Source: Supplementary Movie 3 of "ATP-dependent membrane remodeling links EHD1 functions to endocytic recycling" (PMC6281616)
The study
The authors purify human EHD1, an ATP-binding member of the dynamin family that works at the endocytic recycling compartment, and test how it behaves on artificial membranes. There are no cells in this assay. Lipid tubes of various widths are drawn out by buffer flow over a PEG-coated coverslip and settle onto it. The standard lipid mix is 40% phosphatidylserine (DOPS), 59% DOPC and 1% of a red membrane dye.

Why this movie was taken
To follow the protein itself over time after it is flowed onto the tubes with ATP. Green is EHD1 fused to EGFP at its C-terminus, the wild-type sequence; the membrane dye is not shown, so a tube is seen only where green protein marks it. The text describes using 0.1 µM protein to reduce background, probably the condition here. Assays were run at 37 °C. Single panel; the clock is in seconds, about 1 s per frame, with the usable part from 12 to 118 s. No scale bar is given.

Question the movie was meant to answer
Does the EHD1-EGFP signal on the tubes change over time when ATP is present, and if so where and how?

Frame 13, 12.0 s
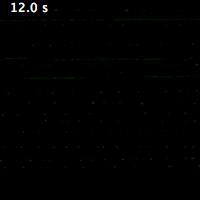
The system is a stripped-down version of an endocytic recycling tubule: lipid tubes rich in negatively charged phosphatidylserine, and EHD1-EGFP arriving from solution with ATP. From other work, EHD proteins are dimers that bind ATP through a dynamin-like G domain, touch acidic membrane with the tips of their helical domains, and assemble side by side into curved oligomers that can wrap a tube. ATP binding favours assembly, while hydrolysis is thought to act as a timer for disassembly (PMC9741607). In cells, EHD1 helps release cargo carriers from recycling membranes. Here no other proteins can do the work, so any change must come from EHD1, its nucleotide and the membrane, or from flow acting on the tubes. The movie asks whether the bound protein stays evenly spread or reorganises.

At 12 s, EHD1 has only begun to load. EHD1-EGFP traces roughly parallel tubes, aligned presumably by the flow that drew them out, but so faintly that they emerge clearly only after brightening. Three tracks show faint stretches of line, while several others already show small separate dots, which are probably the first clusters, although compression breaks up such weak signal. Low coverage fits early recruitment from a dilute pool, probably 0.1 µM. Tube width and continuity remain unknown without the membrane dye.

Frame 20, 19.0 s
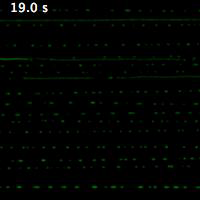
EHD1 is loading quickly, and its pattern differs between tubes. Over seven seconds EHD1-EGFP builds into nearly continuous lines on three tubes, while along other tracks it concentrates into rows of separate foci. Many foci stay put as they brighten, but some already drift toward a neighbour, by as much as most of a focus spacing.

Growing foci fit nucleation: a few EHD1 dimers settle, neighbouring ATP-bound dimers join them, and local assembly outpaces even coating. The split between tubes probably reflects width, with curvature setting where the oligomers form, but without the membrane dye I cannot rule out tubes that were already beaded. The dark gaps along the continuous tubes narrow or partly fill as the signal rises, so they are not evidence of cutting. ATP hydrolysis is not resolved here either.

The lowest tube behaves differently. It is undetectable until 16 s, then appears within a second or two as an already beaded row, which slides along its axis at about one focus spacing every three to four seconds. Its foci keep their order and spacing, so the whole tube is probably being carried by flow as it settles into focus, with its coat already begun. That is transport of membrane, not sliding of EHD1 along it.

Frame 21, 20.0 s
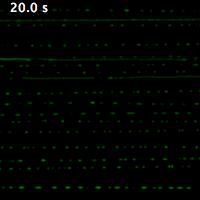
EHD1 keeps its early arrangement on most tubes over this second, with no resolvable step of assembly or disassembly. There the foci stay at the same sites, with no clear merging, which fits oligomers anchored where they nucleated better than freely diffusing patches, though one second cannot exclude slow growth or exchange with protein in solution. The lowest tube is the exception: its whole row of foci moves along the axis by about a third of a focus spacing. All the foci move together and keep their separations, so the tube is still being carried, probably by flow, with EHD1 riding on it.

The one contrast worth following lies within a single continuous track: EHD1-EGFP is much denser along one end stretch than beyond it. The edge of that stretch does not advance in this second, and it follows compression blocks, so I would not call it a spreading coat. The dense stretch may be a longer oligomer, or simply a wider or overlapping piece of tube offering more membrane. The wide gap in another continuous track also persists; without the membrane dye, it could be bare tube or a pre-existing break, and it does not show scission.

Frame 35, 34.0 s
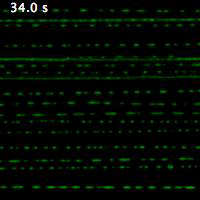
EHD1 is still loading on every track, but the striking change is that neighbouring foci approach each other and fuse. On one tube with long dashes, three pairs of EHD1-EGFP foci close their gaps between about 23 and 35 s, and in some pairs both partners move inward. On two tubes lower down the field similar pairs join by about 33 s. Mutual approach cannot come from drift of the whole tube, so EHD1 oligomers probably slide on the membrane and bind on contact, perhaps drawn together by the way they deform the tube between them. Growth by added dimers continues too, since the total signal more than doubles. The dark spaces hold little detectable EHD1, but whether membrane there is thinned or cut is unknown without the dye. Nothing shows net coat loss.

The lowest tube stops its fast slide by about 23 s. The wide gap in one continuous track fills by about 25 s, so it was probably unloaded membrane.

The dense stretch on another continuous track reaches the place where a beaded track meets it by about 26 s and keeps advancing, while a second dense line advances from the opposite end. Foci of the beaded track crowd together just ahead of the first front. The two tubes are probably zipping together side by side from both ends, though a spreading coat is still possible.

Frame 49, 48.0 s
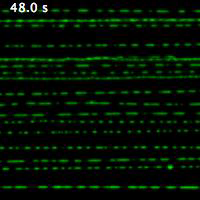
EHD1 both loads and coarsens. EHD1-EGFP signal nearly doubles again, and early in the interval several pairs fuse: on the tube with the small bright bump, a focus that has slid toward the dash under the bump joins it by about 38 s, another pair on that tube joins by about 37 s, and a pair on the tube just below the converging tracks joins at about the same time. The dashes then lengthen, which fits dimers adding at oligomer ends. Finely dotted tubes keep close-set small dots. Each tube keeps its own dash length and spacing, probably set by its width. Some sharpening at 48 s is compression.

The single line where the beaded and continuous tracks meet keeps advancing along the two-track stretch and covers much of it by 48 s. By then the joined part is no brighter per unit length than the two separate tracks together, which favours two tubes zipping side by side over one denser coat. EHD1 might bridge them, or flow or tension might bring them together.

Between about 41 and 48 s the dashes on the lowest tube shift together, and so do the foci on one side of the rounded accumulation on the tube above, moving toward it while it stays pinned. Most other tubes do not follow, so tube slack or flow probably carries these coats. No general coat loss appears.

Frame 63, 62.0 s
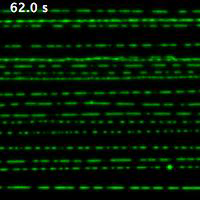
EHD1 keeps coarsening, with fewer and longer assemblies on many tubes, while loading continues: total EHD1-EGFP signal rises by more than a third. Neighbouring dashes become one in several places. On the tube just below the converging pair, two dashes join by about 57 s, and on another a dot joins the adjacent dash by about 53 s.

Some unions leave a wider dark space on the far side, although across the dashed tubes the spaces become fewer and somewhat narrower. On the lowest tube, the joined dash sits away from one segment's former outer end, and on another tube an assembly has shifted toward its neighbour. Short slides and coalescence, or loss at one end with gain at the other, therefore work alongside growth. Mobile oligomers probably bind one another on contact, perhaps carrying membrane with them; whether ATP hydrolysis helps is untested here. The lowest tube's whole run of dashes also shifts a little further the same way until about 55 s, so part of the movement there belongs to the tube.

The finely dotted tubes change little and the continuous ones stay coated, which keeps tube width a plausible control. The converging tubes join slightly further to about 52 s, then stall while still partly separate. Membrane thinning or scission in the dark spaces remains unresolved.

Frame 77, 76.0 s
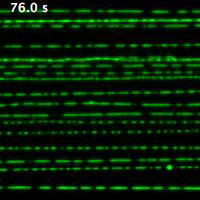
EHD1 continues to coarsen, and small assemblies now disappear in favour of longer ones. On the tube carrying the small bright bump, two EHD1-EGFP dashes close the space between them at about 69 s. The joined dash is only slightly longer than the two together, and its outer end has drawn inward, so this looks like coalescence, with little need for new protein to fill the space. Two tubes below the converging pair the dots change little, but on the tube next to that pair two isolated dots vanish as the dashes beside them lengthen.

Small oligomers are probably less stable: they may slide into a larger neighbour, or shed dimers that rebind at longer ends along the membrane or through solution. On the lowest tube several dashes shift the same way, so lipid or tube movement may carry coats along.

Finely dotted and continuous tubes keep their patterns, and the converging pair remains stalled. Wider spaces now separate some assemblies, but they show only where EHD1 is depleted, not whether membrane is thinned or cut.

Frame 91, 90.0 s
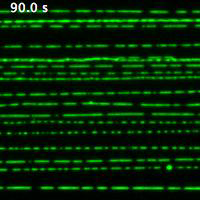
EHD1 is still coarsening, more slowly, by rearranging bound protein and by continued loading. Total EHD1-EGFP signal still rises by about an eighth, and on average the remaining spaces on the dashed tubes narrow, so new dimers are still arriving at the coats.

On the tube carrying the longest assemblies, two dashes close their gap by about 78 s. The joined dash then hardly changes and is no longer than the stretch the two spanned, so either one slid inward or the gap filled. On the tube above, an isolated dot fades out by about 81 s between two longer dashes, whose facing ends creep inward, which again fits small oligomers feeding larger ones.

On the lowest tube two dashes merge into one by about 83 s, while the run of dashes behind them shifts slightly the same way and leaves a marginally wider space at the rear. This tube had moved as a whole before, so its coats probably ride on a moving tube or its lipid, through slack or residual flow; the fusion itself might also draw them along.

Finely dotted tubes largely keep their spacing, perhaps because their oligomers are held more firmly. ATP's role and membrane thinning or scission remain untested.

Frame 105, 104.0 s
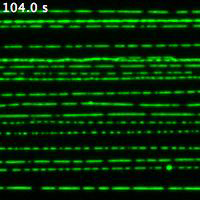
EHD1 keeps coarsening at a slow pace, with two more fusions that seem to take different routes. On the tube carrying the small bright bump, the gap between the dash under the bump and its neighbour shallows until they read as one by about 99 s. Their outer ends do not draw in, so dimers probably filled the gap, recruited from solution or along the membrane. On the uppermost tube two short dashes join by about 94 s while the outer end of one retreats, which fits sliding or end-to-end transfer better.

On the tube just below the converging pair, some EHD1-EGFP dashes lengthen slightly and the spaces between them narrow, which sliding alone cannot explain. Total signal also rises by about a tenth, so growth at the ends continues. On the lowest tube the run of dashes creeps only slightly further the same way, and the space behind it hardly changes, so whatever carried those coats is nearly spent.

The finely dotted tubes, converging pair and rounded accumulation barely change. No general coat loss appears.

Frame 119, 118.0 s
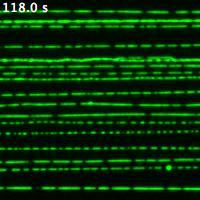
EHD1 ends the movie still coarsening, with one more large union on the tube carrying the longest assemblies. There, one end of an EHD1-EGFP dash reaches a small isolated dot by about 108 s and takes it in, and the space to the next long dash largely fills by about 116 s, though a shallow dip remains. The outer ends hold their places, at the dot's site and at the far end, so dimers probably filled both gaps. Sliding would have drawn an end inward. This supports continued growth at oligomer ends, fed from solution or from protein already on the membrane.

Elsewhere EHD1 is nearly settled. Total signal rises only slightly and the remaining spaces narrow a little, the lowest tube's run of dashes has almost stopped creeping, and the finely dotted tubes, converging pair and rounded accumulation persist.

Overall, EHD1 with ATP goes from sparse foci to longer, fewer coated stretches on many tubes, by both loading and fusion and without general coat loss. The tube-specific patterns probably reflect width. No coated track has parted with recoiling ends, so no such break is seen; a cut whose ends stayed put would be hidden without the membrane dye. With no no-ATP control here, ATP's role cannot be judged.

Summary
EHD1 dimers bind phosphatidylserine-rich membrane and, from other work, ATP binding favours their assembly into curved oligomers (PMC9741607). Here EHD1-EGFP starts faint at 12 s. By 19–20 s it marks three tubes almost continuously, but gathers as rows of separate foci on most others. Two processes then run together. Protein keeps loading throughout, fastest early on, so dashes lengthen and brighten. From before 34 s EHD1 also coarsens: neighbouring foci approach, in some pairs from both sides, and fuse; later, dashes join and some isolated dots vanish beside longer dashes. Some unions draw an outer end inward, which suggests sliding or transfer of protein; others, such as the long one nearly complete at about 116 s, look like gap filling. On eight dashed tubes the spaces between coats fall from about 98 to 56 between 34 and 117 s and halve in mean width. Change slows late in the movie, and continuous and finely dotted tubes largely keep their character. No general coat loss appears, so net assembly outweighs any disassembly on this timescale. Some motion is not EHD1's own: the lowest tube's foci slide together at 16–22 s, and its dashes shift together again at about 41–55 s, probably with the tube.

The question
Yes. With ATP present, the EHD1-EGFP signal rises along the tubes and reorganises from foci into fewer, longer dashes separated by spaces with little detectable protein. The 12 and 20 s frames show loading and foci; 34 and 48 s show fusion already under way; 62, 90 and 118 s show further lengthening, fusion and narrowing spaces. The movie answers when, where and how the protein pattern changes clearly, but the mechanism only partly: end growth, sliding and protein transfer cannot be fully separated. It does not show that ATP binding or hydrolysis causes the change, because there is no nucleotide control. Nor does it show whether membrane in the dark spaces is normal, thinned or cut, because the dye is absent. No coated track parts and recoils here, whereas in the study's Movie 1, which shows the membrane dye, tubes bead and some part with recoiling ends.

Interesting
First, each tube keeps its own character, continuous, dashed or finely dotted, to 118 s. Width may set nucleation and growth. I am confident of the pattern, but not the cause; measuring dye-based radius before adding EHD1 would test it.

Second, separate foci move toward each other before fusing, mainly between 20 and 38 s. Coats that deform the tube might attract one another through the membrane between them, or loss at one end with gain at the other might mimic movement. A later review says ATP-bound EHD1 makes membrane bulge and leaves the regions between severely thinned (PMC13282721), which would fit the first idea. I am confident of the approach and only tentative about its cause. Two-colour imaging, photobleached marks on the coat and lipid, and ATP-versus-nonhydrolysable-analogue controls would test it.

Third, two converging tracks join progressively from both ends of a two-track stretch between about 26 and 52 s, then stall. By 48 s the joined part carries no more signal than the two tracks together, so two tubes zipping side by side is likelier than a spreading coat. Whether EHD1 bridges them or flow and tension do it is open, so my confidence is moderate for zipping and low for the cause. Imaging paired dye-labelled tubes with and without EHD1, without flow, would help.

